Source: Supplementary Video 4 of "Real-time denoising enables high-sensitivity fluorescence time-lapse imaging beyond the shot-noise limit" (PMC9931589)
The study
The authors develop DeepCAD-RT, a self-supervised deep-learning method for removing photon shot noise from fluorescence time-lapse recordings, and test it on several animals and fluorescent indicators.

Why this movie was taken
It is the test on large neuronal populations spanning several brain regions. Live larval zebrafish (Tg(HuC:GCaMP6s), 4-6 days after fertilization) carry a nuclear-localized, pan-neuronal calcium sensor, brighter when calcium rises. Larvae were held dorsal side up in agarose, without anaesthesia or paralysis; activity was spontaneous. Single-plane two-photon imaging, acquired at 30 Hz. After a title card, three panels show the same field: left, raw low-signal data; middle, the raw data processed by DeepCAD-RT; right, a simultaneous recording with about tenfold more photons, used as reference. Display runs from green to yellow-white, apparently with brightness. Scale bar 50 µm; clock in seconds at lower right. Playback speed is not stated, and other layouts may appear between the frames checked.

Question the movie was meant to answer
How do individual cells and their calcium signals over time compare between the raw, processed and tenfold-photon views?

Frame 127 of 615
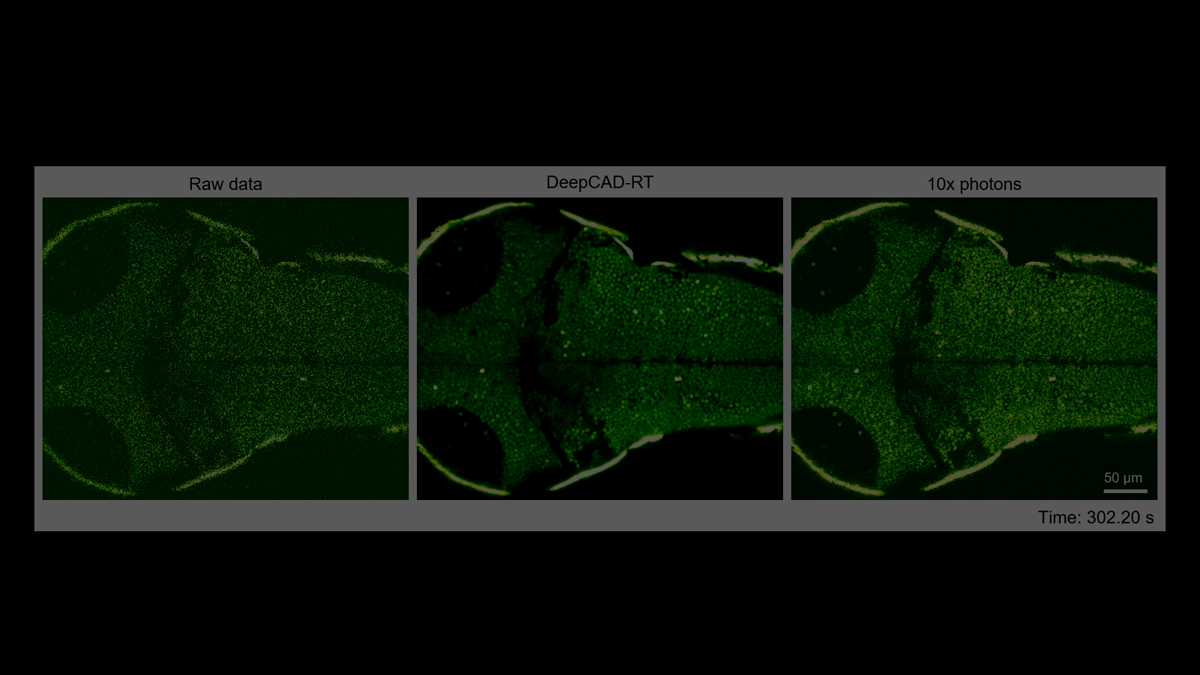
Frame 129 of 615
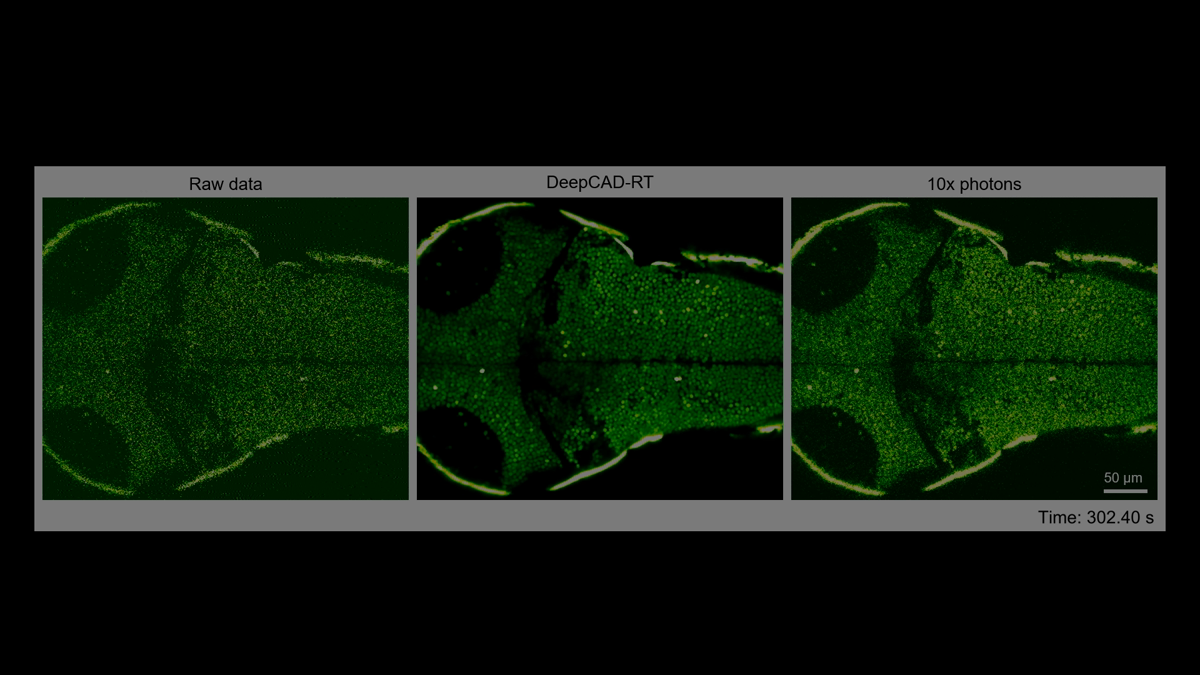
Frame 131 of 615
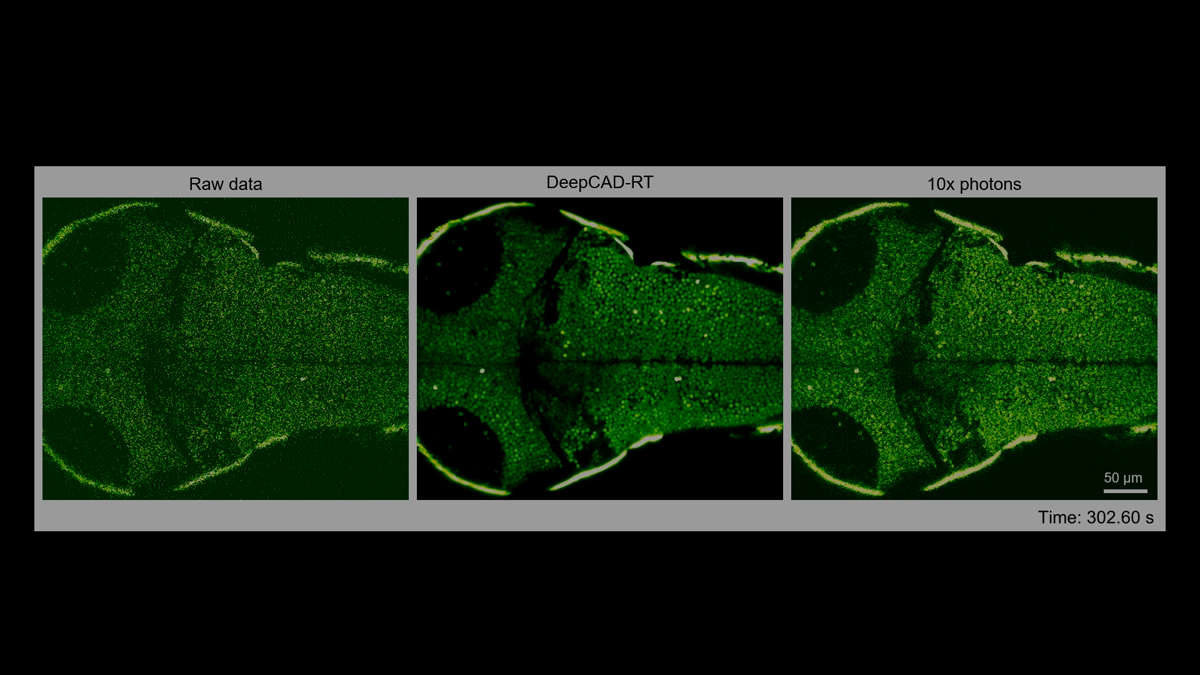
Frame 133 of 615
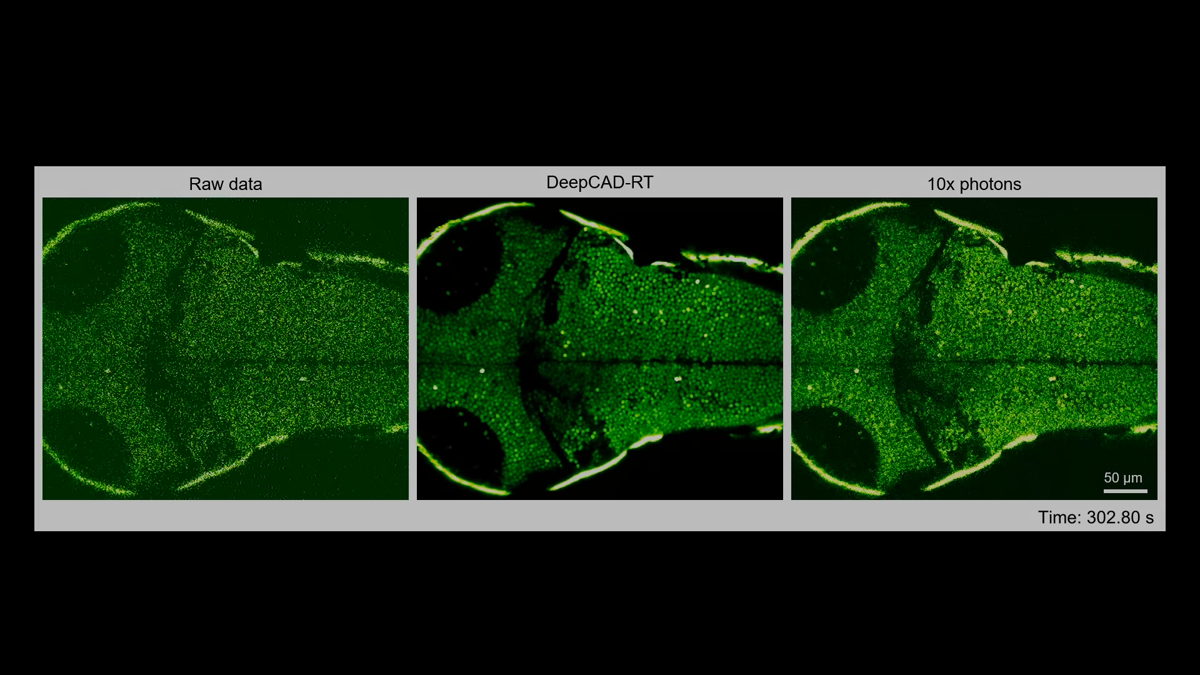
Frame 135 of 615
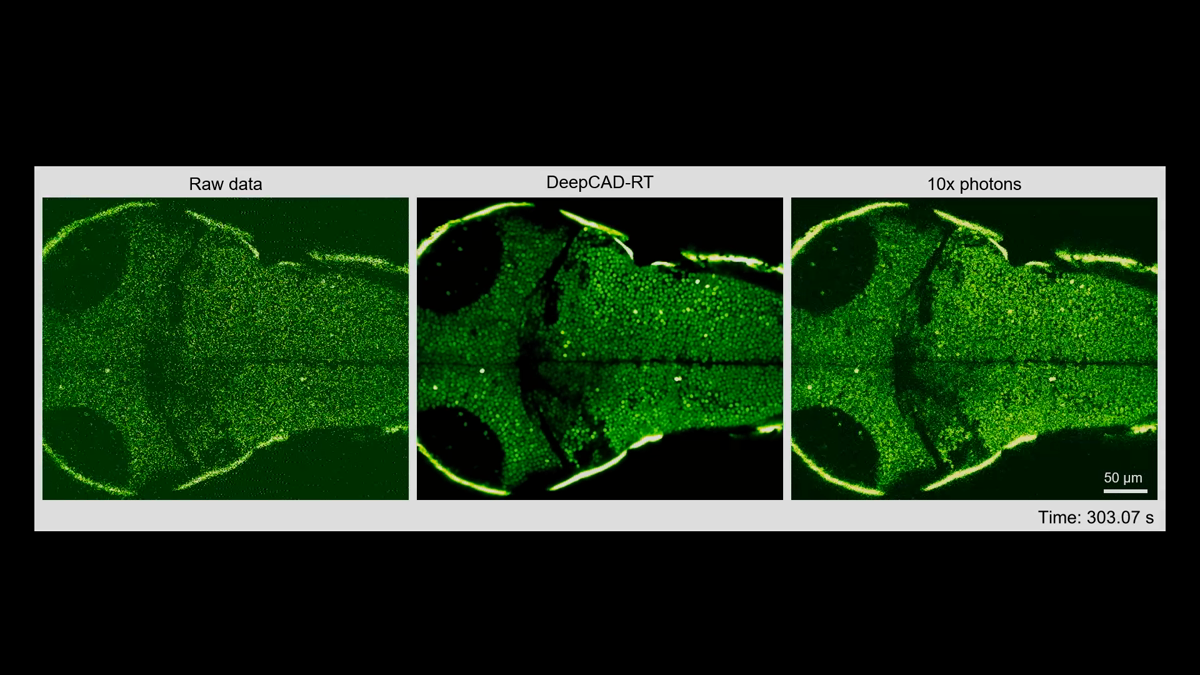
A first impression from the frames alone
Possible slow rhythm of about 15-18 s in the one-sided anterior hindbrain. Seen: nuclei in this area are bright near the start (about 302 s), dimmer by about 312 s, modestly brighter near 319 s and dimmer by 328.6 s. An adjacent anterior pair fires near 336-337 s and fades by about 346 s, and a one-sided group rises from about 350.4 s. These active episodes are roughly evenly spaced. Known: an anterior hindbrain turning region that biases swim direction has been described (PMC4841782). Inference: this could be one side of a slow oscillator, with the partner out of plane because of head roll. It may not be the same cells each time, and about four episodes cannot establish a rhythm.

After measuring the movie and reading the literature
Supposed slow hindbrain rhythm joins different cells' events
The evenly spaced flashes one reader saw in a baby zebrafish's hindbrain are real, but they come from different cells and from one event on both sides of the brain, and no cell in the spot repeats at the proposed interval.

Some things could not be tested. The published movie gives 54 s of one plane in one larva, without eye or tail recording, so circuit identity and cause stay open, and a weak or irregular rhythm cannot be excluded.

A slow left-right alternation is well described in the anterior hindbrain of larval zebrafish. It biases swim turns (PMC4841782) and paces gaze with a period near 20 s (PMC5608914). The first reader wondered whether one half of it could be seen here, because flashes behind the midbrain-hindbrain boundary came about every 15-18 s.

The flashes are real. Three nuclei rise and fall together (r 0.73-0.84, tenfold-photon view). They are bright at 302-308 s, peak at 319 s, fade by about 330 s and rise strongly at 350 s. All three views agree on the main events and drift is at most 0.05 pixel.

The series is made of different cells. The 336-337 s episode belongs to two other nuclei about 53 µm away, flat through the earlier episodes (r=0.19 with the first three). The 350 s episode is not one-sided: 65 of 507 nuclei on one side and 34 of 339 on the other brighten, with groups on both sides starting at 349.3 s, before the medial three.

None of the three nuclei shows a significant 15-18 s rhythm (0 of 3; trio mean p=0.32-0.51), while an added rhythm is detected in 3 of 3 control sites and in the trio itself. Their mean autocorrelation before 348 s is negative at 13-18 s. Against this, pooling the trio with the pair gives borderline values (p=0.04-0.09). That pooling was chosen from the flashes themselves, and the two parts are unrelated before 348 s, so I give it little weight. Across the hindbrain 16 of 184 active nuclei reach p<0.05, about 9 expected.

A hidden partner cannot be tested: the mirrored patch is dark. One nucleus across the midline fires when the three are dim (r=-0.67), but about one such match is expected by chance, and its neighbours split evenly. Extended Data Fig. 6d seems to follow that nucleus for 600 s, with irregular gaps and long silences (match inferred).

The best account is that the eye joined irregular medial activity, one event in a separate pair, and a bilateral burst that may accompany movement (untested). The three nuclei may belong to known turning or gaze circuits. Nothing new remains beyond PMC5608914.

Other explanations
1. One side of the known anterior hindbrain oscillator (ARTR/HBO). For: plausible location; 3 co-varying nuclei; pooled signal borderline; 1 nucleus across the midline (172,171) is active near 313, 332 and 340 s when the trio is dim, r=-0.67, 0 of about 157 circular shifts as low; opposite-side active nuclei lean negative overall (28% below -0.4 against 12% above 0.4, n=72). Against: 0.7% of active pairs are that negative, so about 1 of 180 is expected by chance; medial nuclei across the midline split 2 positive and 2 negative of 6; 0 of 5 same-side medial nuclei exceed 0.4; the 350 s event is bilateral. Trio belongs to ARTR/HBO: about 0.2. A 15-18 s rhythm exists but is not demonstrated: about 0.07.

2. Partner out of plane through head roll. The mirrored patch is dark (47 against 102), so one-sidedness carries no information and antiphase is untestable here. It does not support a rhythm.

3. Artefact (drift, denoiser, compression, display). Against: drift at most 0.05 px, three panels agree, key-frame steps are 3.3 s apart. A z-shift adding to the 350 s brightness is not excluded, about 0.2.

4. Saccade-related cells (PMC8260785). Region fits; no eye record; untested, about 0.15.

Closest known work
Nearest: PMC5608914 (opened, passages): self-oscillating hindbrain population, rhombomeres 2-3, left and right antiphase (r=-0.43 example), period 19.9±4.8 s, n=8 fish. Same: anterior hindbrain, larva in agarose, similar time scale. Different: hundreds of cells in volumes; here 3 cells, 1 fish, 1 plane, no demonstrated period. Left as new: nothing.

PMC4841782 (opened, passages): ARTR, rhombomeres 2-3, activity decays over 5-10 s after a turn; spans about 80 µm in depth. Here there is no turn record.

PMC10171858 (opened, passages): ARTR alternation with Lorentzian spectra, modelled as switching between metastable states; the known circuit need not keep a fixed interval.

PMC8260785 (opened, passages): pre-saccadic and eye-position cells across the hindbrain, many near the midline.

PMC12803470 (abstract only): hidden Markov model of ARTR states.

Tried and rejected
- Drift, fade-in, key-frame steps and denoiser artefact as the source of the episodes: rejected.
- 15-18 s periodicity in the trio: 0 of 3 nuclei; controls found.
- Pooling trio and pair: borderline p=0.04-0.09; not accepted, because the selection is post hoc and the parts have r=0.19.
- Scan of all active hindbrain nuclei: 16 of 184 at p<0.05, about 9 expected; a slight excess that was not followed up, with none of the trio among them.
- Whole-clip autocorrelation: not used, because it failed its control on the trio.
- Antiphase partner: 1 nucleus, about 1 expected by chance.
- Supplementary Video 3 as a repeat: wrong region.
- Placing the trio on the Extended Data Fig. 6d line: not crossed.
- Values are summed display colour, rising but not linear with signal; bright peaks may saturate.

